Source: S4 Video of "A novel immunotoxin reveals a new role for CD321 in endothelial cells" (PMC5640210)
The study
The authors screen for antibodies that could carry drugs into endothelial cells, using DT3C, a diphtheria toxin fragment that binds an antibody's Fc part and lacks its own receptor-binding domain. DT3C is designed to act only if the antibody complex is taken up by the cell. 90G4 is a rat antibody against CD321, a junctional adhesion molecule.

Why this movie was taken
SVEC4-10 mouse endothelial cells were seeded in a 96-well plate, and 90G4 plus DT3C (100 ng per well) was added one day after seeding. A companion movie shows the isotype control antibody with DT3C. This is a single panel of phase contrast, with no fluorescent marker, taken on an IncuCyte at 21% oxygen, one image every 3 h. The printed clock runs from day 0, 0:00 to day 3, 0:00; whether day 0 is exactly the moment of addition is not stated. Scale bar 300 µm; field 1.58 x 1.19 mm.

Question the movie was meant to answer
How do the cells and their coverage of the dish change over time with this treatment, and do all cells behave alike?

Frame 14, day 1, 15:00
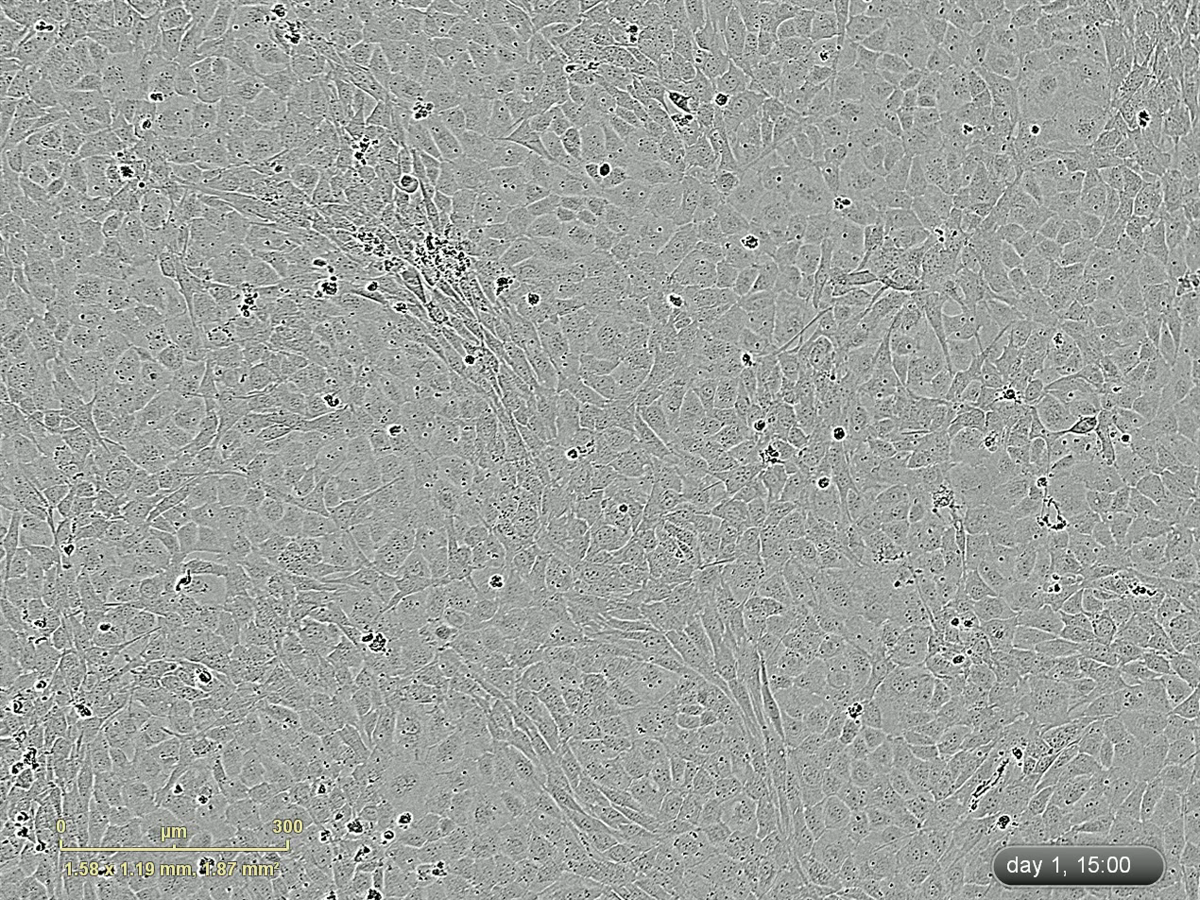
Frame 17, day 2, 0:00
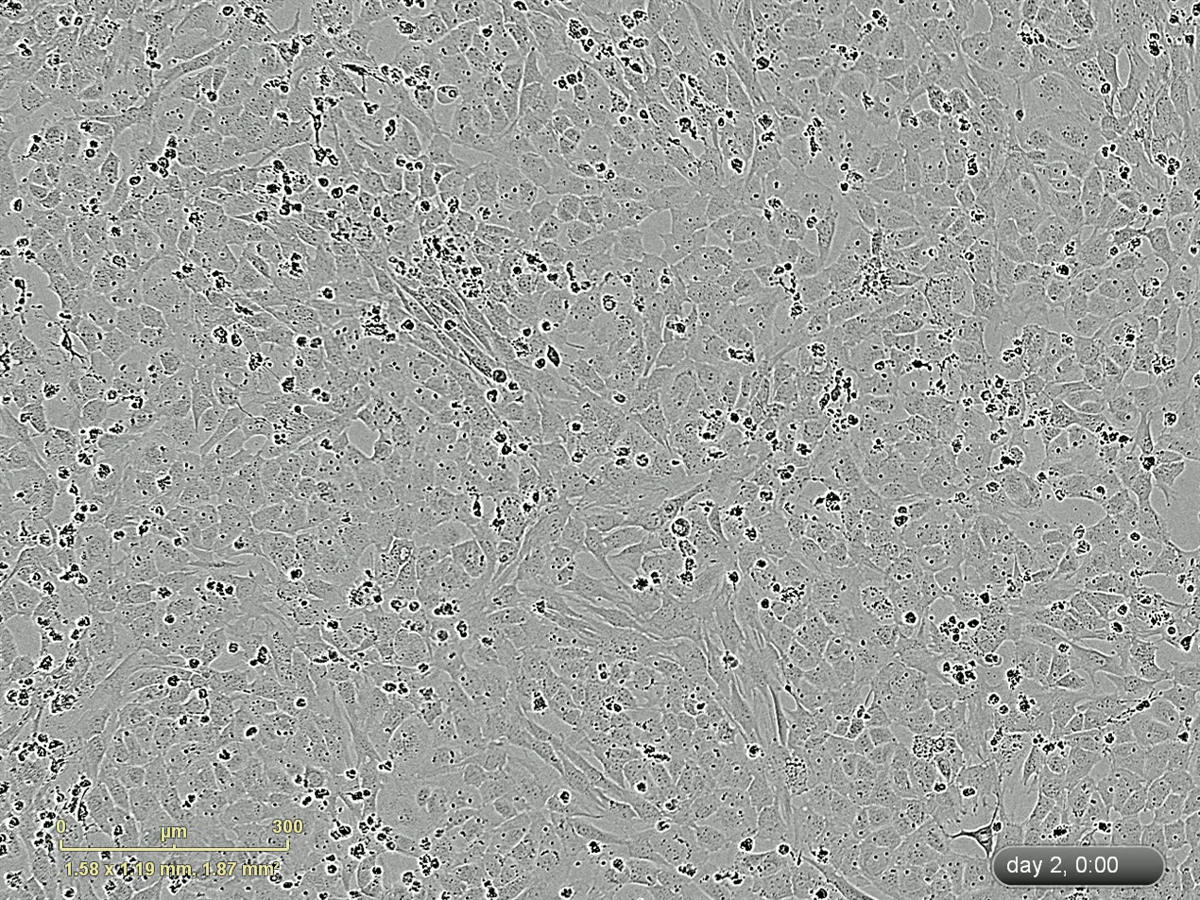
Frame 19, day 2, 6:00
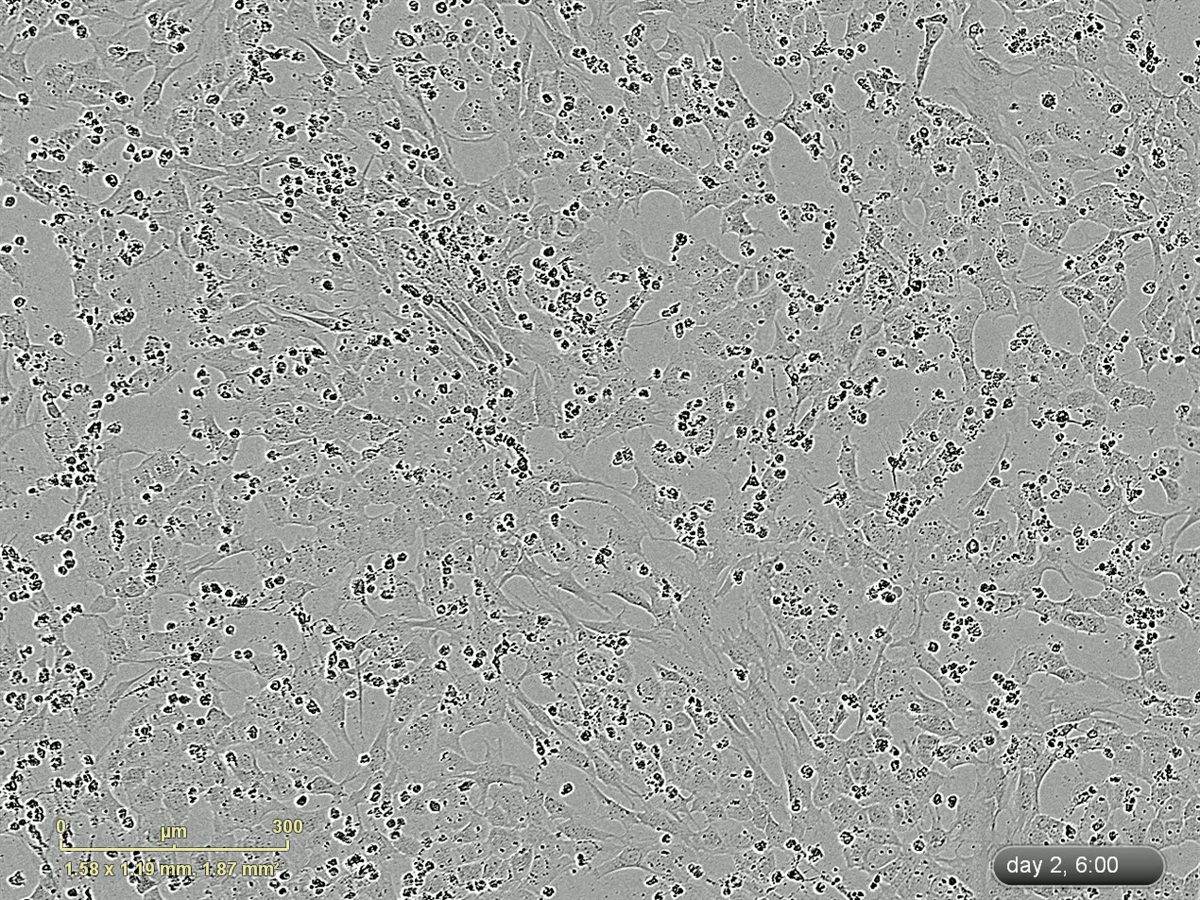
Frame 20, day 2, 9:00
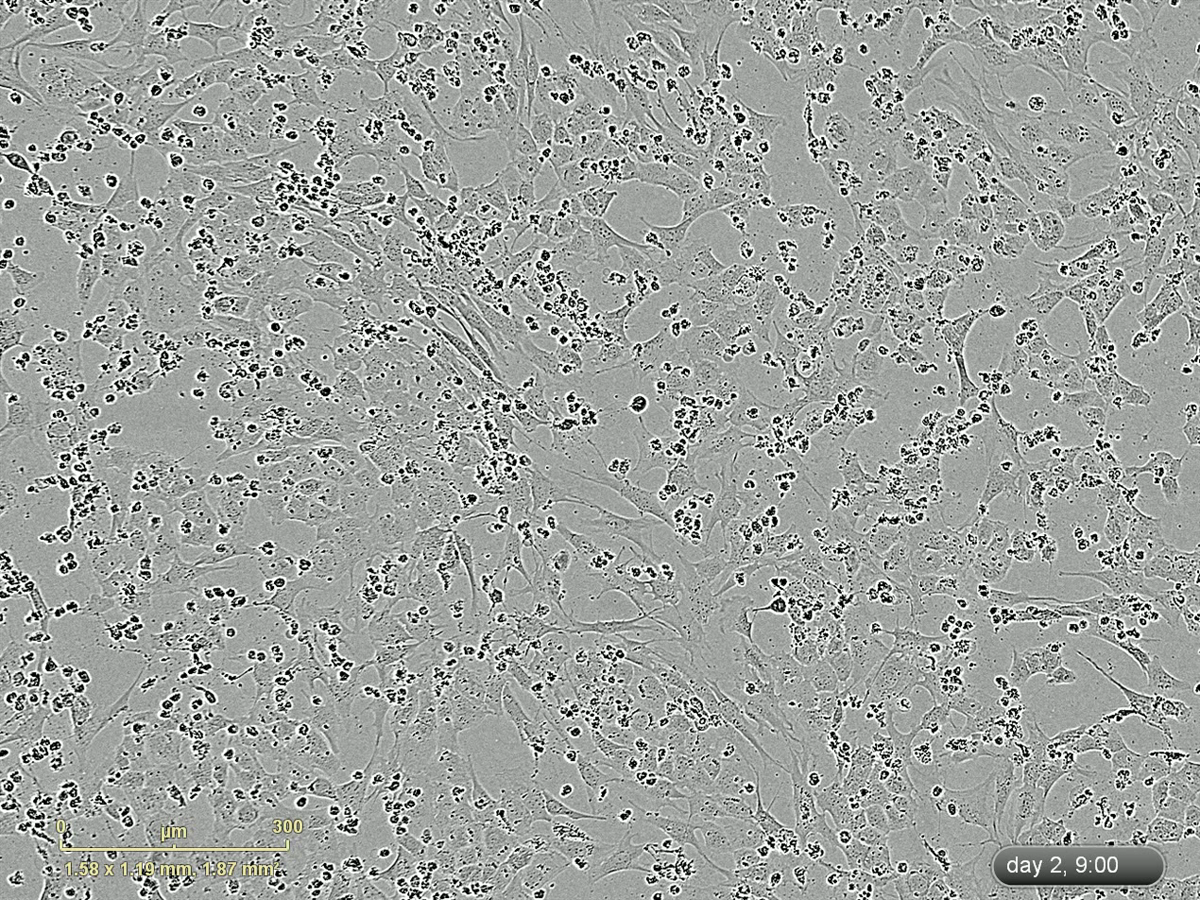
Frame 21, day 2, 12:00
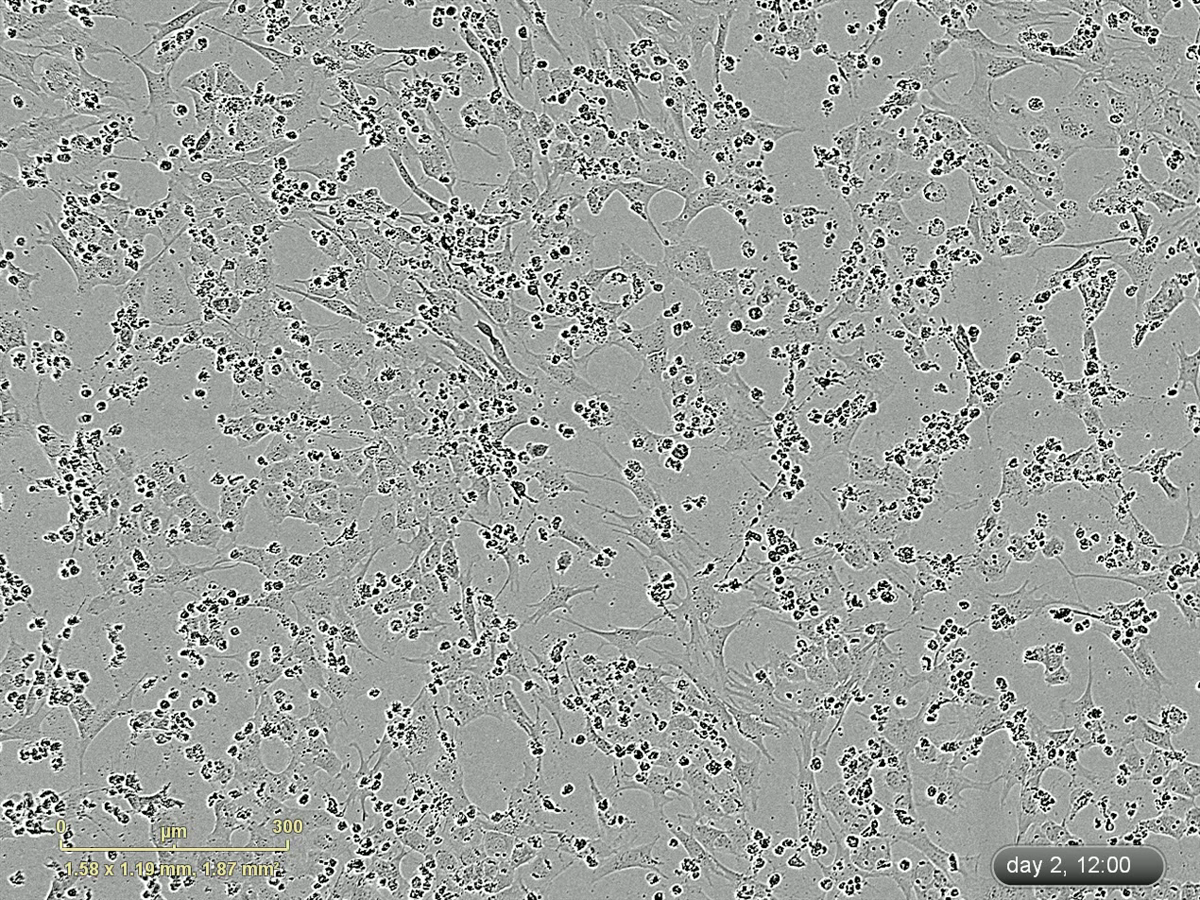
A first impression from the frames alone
A coherent patch of elongated cells in the last-closed gap stays comparatively free of death. Seen: the central gap closed last (frames 7-11), filled by elongated, overlapping cells. While refractile remnants fill the left, top and right (frames 15-19), this band carries visibly fewer and stays nearly continuous. Spindly living cells are still present near there in frames 23-25. Inference: tolerance may be regional and tied to cell history. Recent migrants with immature or sparse contacts may expose or internalise less CD321, or a clone may be less sensitive. The notes mention persistence here but do not link it to the late-closed gap.

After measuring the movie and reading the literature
A spared patch, but not the last-closed gap
One stream of elongated endothelial cells had fewer dead remnants for about a day under an antibody-toxin, but it is not the gap that closed last, when a spot was covered does not predict survival, and patches this clear may arise by chance in this field.

The test that this finding most needs came out against it. The first reader proposed that cells in the gap that closed last are spared by the antibody-toxin. The spared band is not that gap: only 14% of it was covered at frame 5 or later, and the gap itself collected remnants at the field's average rate. Across tiles, closing time predicted neither remnants nor living area. Exact backtracking of band cells was not possible for frames 6-11, so a few may have come from the gap.

The band does exist. It is a fan of elongated, overlapping cells right of and below centre. Outlined on frame 13, it later held 4 remnant counts against about 20 for random placements, and 10 against 65 in frames 20-22; a ring just outside was also fuller. More living area stayed there until about frame 22. Close views show adjacent cobblestone cells turning granular and dying in place while the stream holds, then loosens into separate cells.

Yet it is one patch in one field, chosen because it looked clear. When the same outline may be placed anywhere, equal or clearer patches appear in three of four time windows, and in the fourth, shuffled fields match it in 5.5% to 37.5% of runs. Of ten elongated streams drawn before mass death, one was clearly spared, one had 4.4 times the early remnants, and the ten together showed no significant effect. Ordinary patchiness is therefore the leading reading, at about 45%.

A biological alternative stays open, at about 35%: a patch of less sensitive, mesenchymal-like cells. The source paper shows some SM22alpha-bright spindle cells with dim 90G4 signal and a lower-binding shoulder in flow cytometry, and loss of antigen is a known route to immunotoxin resistance. Nothing was stained in this well, so this is inference.

One side observation may interest the authors. The paper says that migratory cells rather than sheets are killed, but plots only confluency. In these movies cobblestone sheet is lost, and late living cells are spindle or stellate: at least 35 by eye in one S2 region, none in a cobblestone island, and nearly all of roughly 20 separable cells in one S4 crop. Whether they were spindle before treatment, or changed shape after losing neighbours, was not tested, and automatic counting failed. This raises a question about the paper's wording; it does not settle it.

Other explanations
Late closure or recent migration gives tolerance: about 5%; tested and not supported.
Motile cells sweep remnants out of the band: about 10%. For: remnants clump late. Against: the local deficit is present at frames 15-17, and living area is higher too.
Fewer cells in the band, or less toxin reaching overlapped cells: about 5%. Cell number was not counted; texture before death is not lower in the band (37 vs about 30 elsewhere). Toxin access cannot be tested.

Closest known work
PMC5640210 (source, opened): nearest. Same movie; reports variable CD321 and claims migratory cells are the targets. Left as new: one spared patch unrelated to closing time.
PMC7408526 (opened, passages): decreased antigen expression causes immunotoxin resistance; other toxin, cancer cells.
PMC8301972 (opened, passages): EpCAM, another adhesion molecule, is lowered in mesenchymal-like cells; different molecule.
PMC7602748 (opened, passages): immunotoxin screening review describing 90G4; nothing on regional survival in the passages returned.
PMC11853807 (search result only, not opened): spindle and cobblestone brain endothelial batches; no toxin.
Six searches returned no report of CD321-toxin survival by coverage history or shape; this is a limited search.

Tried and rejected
Closing time vs remnants, bare area and living area. Bare area rises slightly with closing time in one map (rho +0.19, p 0.034), again opposite to protection.
Image orientation vs remnants: early ratios near 1; late top-tenth ratio 0.65-0.72 (p 0-0.007) over the whole field, but 0.85-0.95 (p 0.11-0.35) after masking dense zones, a mask that covers 17% of the field.
Automatic survivor counting FAILED: it found 11 objects in S4 frame 25 and 90 in S2 frame 33, but the overlay shows mostly remnant fringes and missed cells, so its 6 of 11 and 44 of 90 elongated are not used.
Backtracking the band: usable only for frames 11-16 and 5-6 (0-3 px per frame); an origin inside the gap during frames 6-11 is not excluded.
S2 regrowth: living-like area flat at 13-16% from frame 7; not claimed.
Individual fate tracking was not done; 3 h intervals and crowding make identity unsafe.

